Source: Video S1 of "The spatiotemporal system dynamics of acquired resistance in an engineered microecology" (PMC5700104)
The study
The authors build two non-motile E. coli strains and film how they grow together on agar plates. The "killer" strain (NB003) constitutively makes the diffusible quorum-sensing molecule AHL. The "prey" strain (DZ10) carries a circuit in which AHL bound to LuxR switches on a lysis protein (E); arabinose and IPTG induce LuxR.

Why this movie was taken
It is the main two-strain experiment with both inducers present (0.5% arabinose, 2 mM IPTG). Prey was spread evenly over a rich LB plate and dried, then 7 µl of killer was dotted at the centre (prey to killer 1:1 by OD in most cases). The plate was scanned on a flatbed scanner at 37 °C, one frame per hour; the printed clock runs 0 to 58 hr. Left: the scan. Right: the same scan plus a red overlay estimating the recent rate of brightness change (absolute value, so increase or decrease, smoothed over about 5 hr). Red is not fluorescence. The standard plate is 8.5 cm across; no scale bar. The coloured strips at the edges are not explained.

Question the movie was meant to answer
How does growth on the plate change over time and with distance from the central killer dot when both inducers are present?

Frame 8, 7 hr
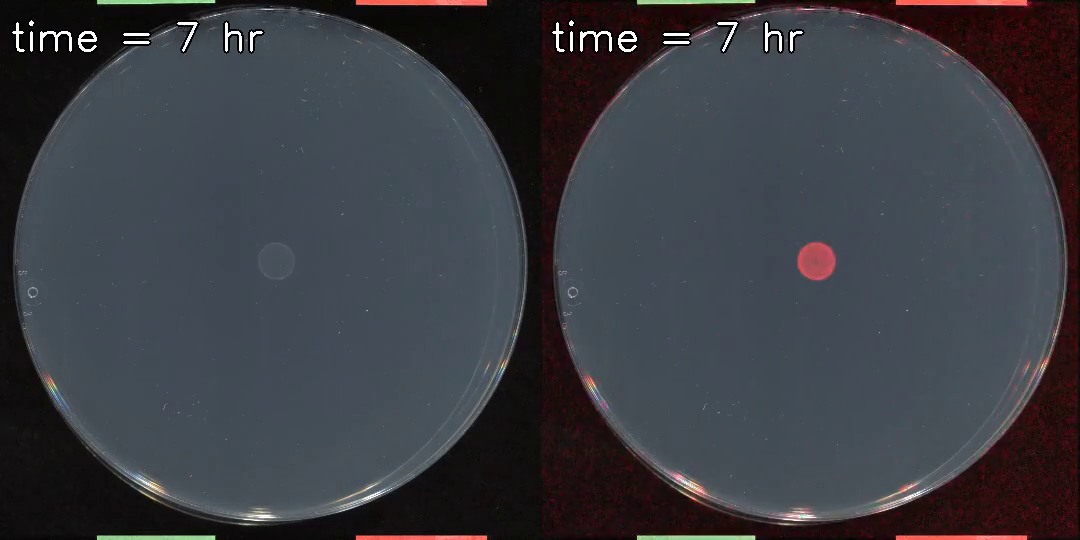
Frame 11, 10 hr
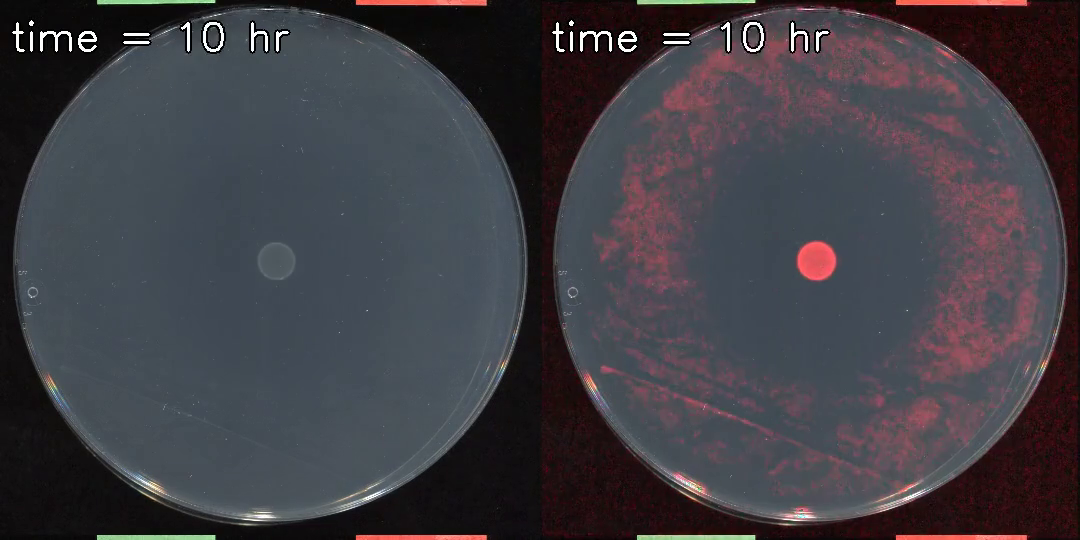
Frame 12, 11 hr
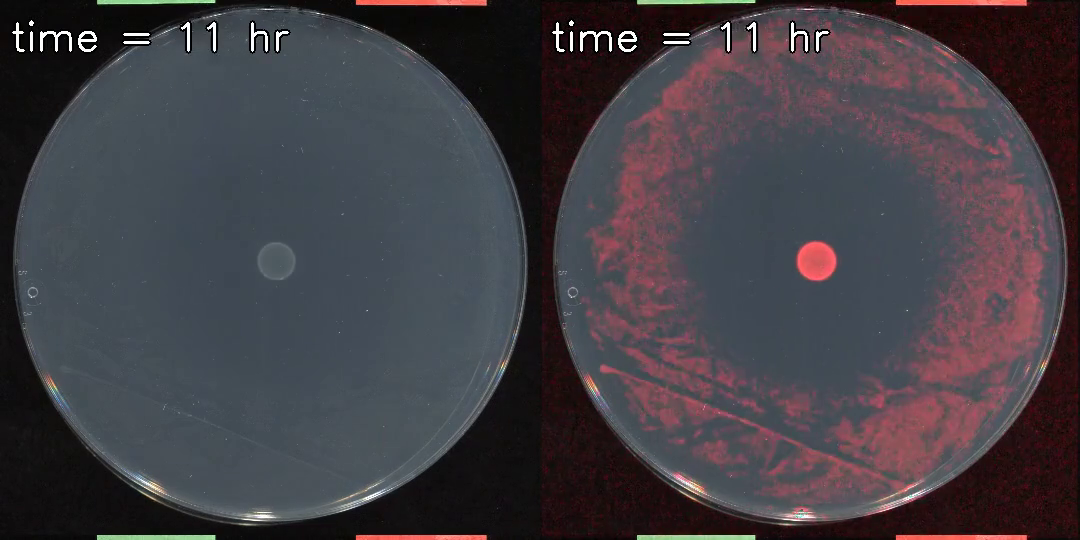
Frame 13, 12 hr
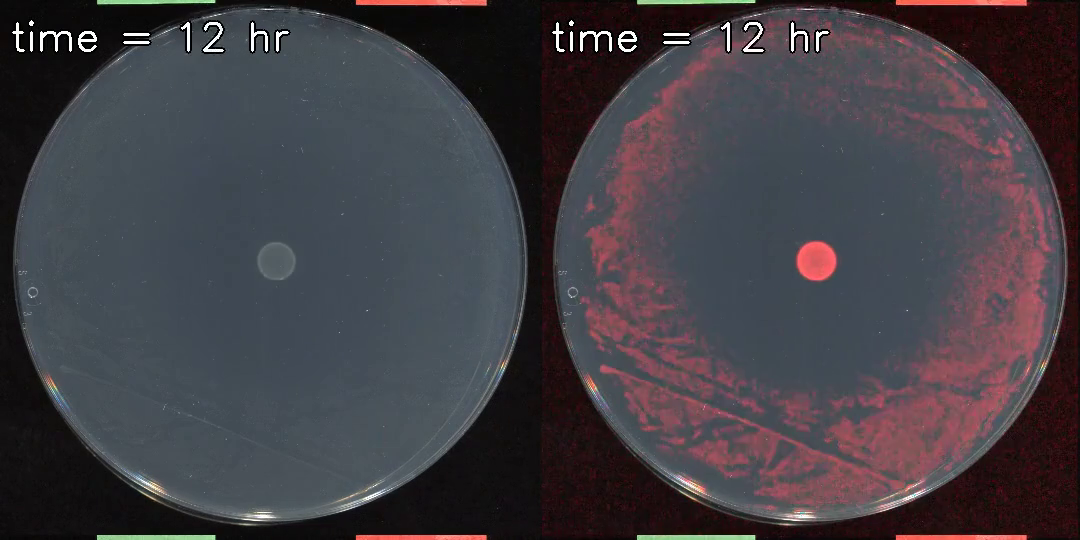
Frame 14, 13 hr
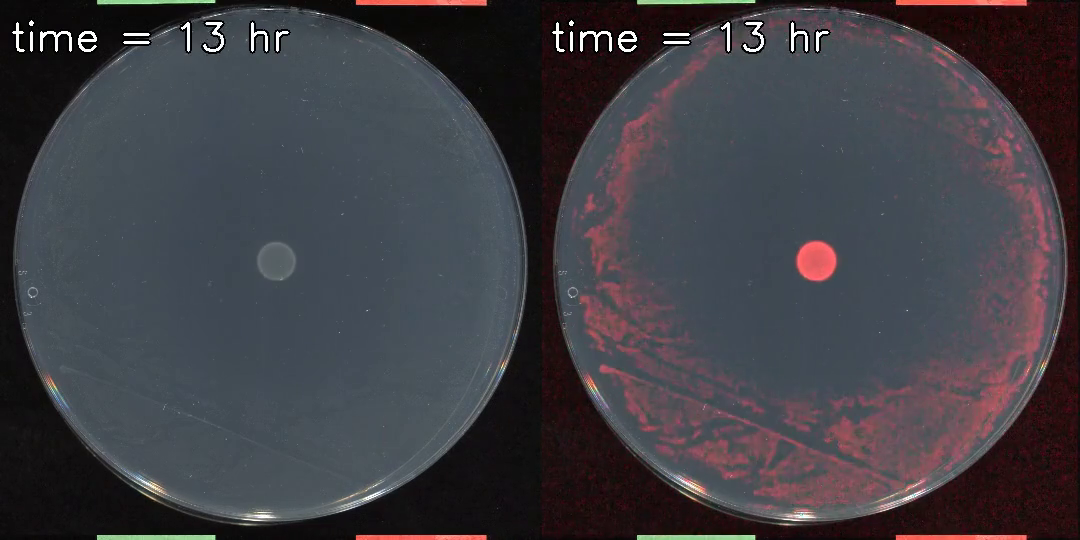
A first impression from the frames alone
The suppressed zone is already about 2 cm wide when prey first become visible, which is early for AHL made on the plate. Seen: the killer dot becomes detectable only at about 5 hr, yet by 8 to 10 hr the inner margin already lies near 2 cm and does not then move outward as a front. Established: for a small molecule, diffusion over nearly 2 cm of agar has a characteristic time of many hours to more than a day, so only a very dilute tail could arrive by then, and the source is largest only at the end. Inference: either the prey respond to extremely little AHL, or much of the signal was there at time zero, carried over in the 7 µl of killer culture. Carry-over would mean that the early zone reflects a preloaded dose rather than live killer output. The AHL-only plate with an empty centre (Video S2) is compatible with this.

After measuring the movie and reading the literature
Kill zone is set before prey become visible
On one killer plate the prey-free zone of about 2 cm is already there when prey first become measurable at 8 to 10 hours and then hardly changes, as inhibition zones usually behave; how the signal got that far so early was not tested, but signal carried over in the killer drop is unlikely because those cells had been pelleted and resuspended in fresh medium.

What the movies cannot settle comes first: none compares washed killer, unwashed killer, supernatant or a non-producing strain, so the source of the early signal is inferred.

The observation holds on the one killer plate. When prey first become measurable at about 8 hours they are missing from a disc of about 1.8-2.0 cm radius. From 10 hours all eight sectors show the margin, near 2.0 cm and then 2.1-2.2 cm to 24 hours; at 8 hours only four do, with scatter. The no-killer plate gives false sector margins up to 12 hours and none from 13. One refinement: the lawn edge is static, but growth stops first near that edge and last at the rim (9.2 hr at 1.9 cm, 14.5 hr at 3.9 cm; a check, raw panel).

One plate per condition shows what the zone depends on. It is absent without killer and absent with lysis-gene-mutant prey beside the killer, so it is not starvation. Uninduced prey show no 2 cm zone at 8-12 hours, only a shallow dip within about 1 cm from 12-13 hours, though those prey also came up earlier. AHL alone gives a static zone of 2.6 cm. With PreyS2 the early zone fills in to 1.3 cm by 20 hours while the killer grows, so a fixed margin is not universal.

An edge already present when the lawn appears is normal: diffusion zones are fixed at a critical time of indicator growth. The killer's visibility at 5 hours is an optical limit; I estimate 400,000 live cells at the start. I favour sensitised prey responding to a dilute tail of AHL made in the first hours, at about 55%.

Carry-over is weakened by Methods: killer cells were pelleted, supernatant discarded, and resuspended and diluted. Calibrated on the AHL plate it would need roughly 60-270 µM in the drop; unwashed culture at an assumed 1 µM falls 400-700 times short.

The timing worry is fair. With measured agar diffusion, signal at 2.2 cm by 9 hours left mostly in the first few hours, and live output reaches the AHL-plate threshold only at very high rates. LuxR sensors responding at 0.03-0.1 nM could close that gap, but threshold, output and effective dose are unmeasured.

The paper plots this zone (Fig. 2E; Fig. S1A) without discussing its timing in the text read. It is an ordinary kind of zone with a testable question about the source.

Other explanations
A. AHL CARRIED OVER IN THE 7 µl (about 10%). For: early-leaving signal is what reaches 2 cm by 9 hr; S2 shows that a time-zero dose can make such a zone. Against: Methods pelleted the killer at OD 0.2, discarded the supernatant, resuspended in LB and diluted 1:2.8. To match S2 the drop would need roughly 60-270 µM AHL at D = 6e-6 to 1e-5; an unwashed culture at an assumed 1 µM gives about 0.01-0.05 nM at the margin, 400-700 times below that threshold. If prey respond to 0.03 nM this gap closes too, for unwashed culture at the higher D. Residual and intracellular AHL were not measured, so this is unlikely, not excluded.
B. TRANSPORT FASTER THAN DIFFUSION IN AGAR, e.g. a surface film (about 12%). For: killer and AHL zones differ by only about 0.5 cm; at D = 2-4e-5 the needed live rate falls to 300-1,700 molecules/cell/s at 0-1 hr lag. Against: measured D for OC6 in agar is 0.9-2.0 mm2/h (2.5-5.6e-6 cm2/s; PMC11197083); no film was seen.
C. NUTRIENT COMPETITION OR OTHER TOXIC PRODUCT (3%). Against: S8, one plate.
D. OPTICAL OR SPREADING ARTEFACT (3%). For: signal is only 1-3 grey levels, and S3 gives some false sector margins up to 12 hr. Against: S3 flat by ring, 0 of 8 sectors from 13 hr; S1 8 of 8 sectors agree from 10 hr; seen in the raw panel.
E. Mixture or plate-to-plate prey differences (about 17%).

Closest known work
NEAREST: PMC5700104 (source, opened) plots this boundary in Fig. 2E; its timing is not discussed in what I read.
PMC4576963 (passages read): zone radius is where concentration equals the inhibitory level at the critical time of indicator growth, citing Cooper and Woodman 1946 and Linton 1958. Same rule; nisin from a well, not a living source.
PMC11197083 (passages read): OC6 diffusion in agar with E. coli reporters, D 0.9-2.0 mm2/h, maximum range 19-33 mm. Same molecule class and scale; droplet source, fluorescence rather than lysis.
PMC5663516 (passages read): sender colony in a receiver lawn; receivers near senders switch on at about 5.25 hr, farther ones at 6-8 hr. Same geometry, cells also resuspended to remove signal; near-saturated lawn, modelled outer radius 10 mm, no kill zone.
PMC8224577 (passages read): LuxR sensor detecting 30-100 pM with extra luxR dosage; further IPTG induction could lower sensitivity.
PMC11162413 (passages read): senders and inducer droplets patterning receivers; no kill-zone timing found there.
LEFT AS NEW: only the measured time course of this margin, and the mismatch between the killer and AHL-dot zones under a simple diffusion budget. No paper testing carry-over against live output for a kill zone was found.

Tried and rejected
Radial medians were too coarse for 1-3 grey levels; replaced by trimmed means and eight sectors. Time to 15% of final level falls spuriously near the margin; not used. The overlay panel of S1 gave noisier 90% times (13.0 hr at 2.1 cm, 10.3 at 2.3, 13.3 at 2.5) than the raw panel, because the overlay alters the image; so the outward sweep rests on the raw panel and the overlay's shrinking red ring. S2, S3 and S11 exist only with overlay, so their 90% times are less exact and the contrast with S3 is weaker than it looks. The point-source model was replaced by a disc source with lag, optional decay and wide D; results span orders of magnitude, it ignores the plate wall and assumes mixing through 0.4 cm of agar. The outward arrest is not claimed as an AHL front: it moves at roughly 0.5-0.8 cm/hr, growth also stops without AHL in S3, and the rim is late on S2 and S3 too.

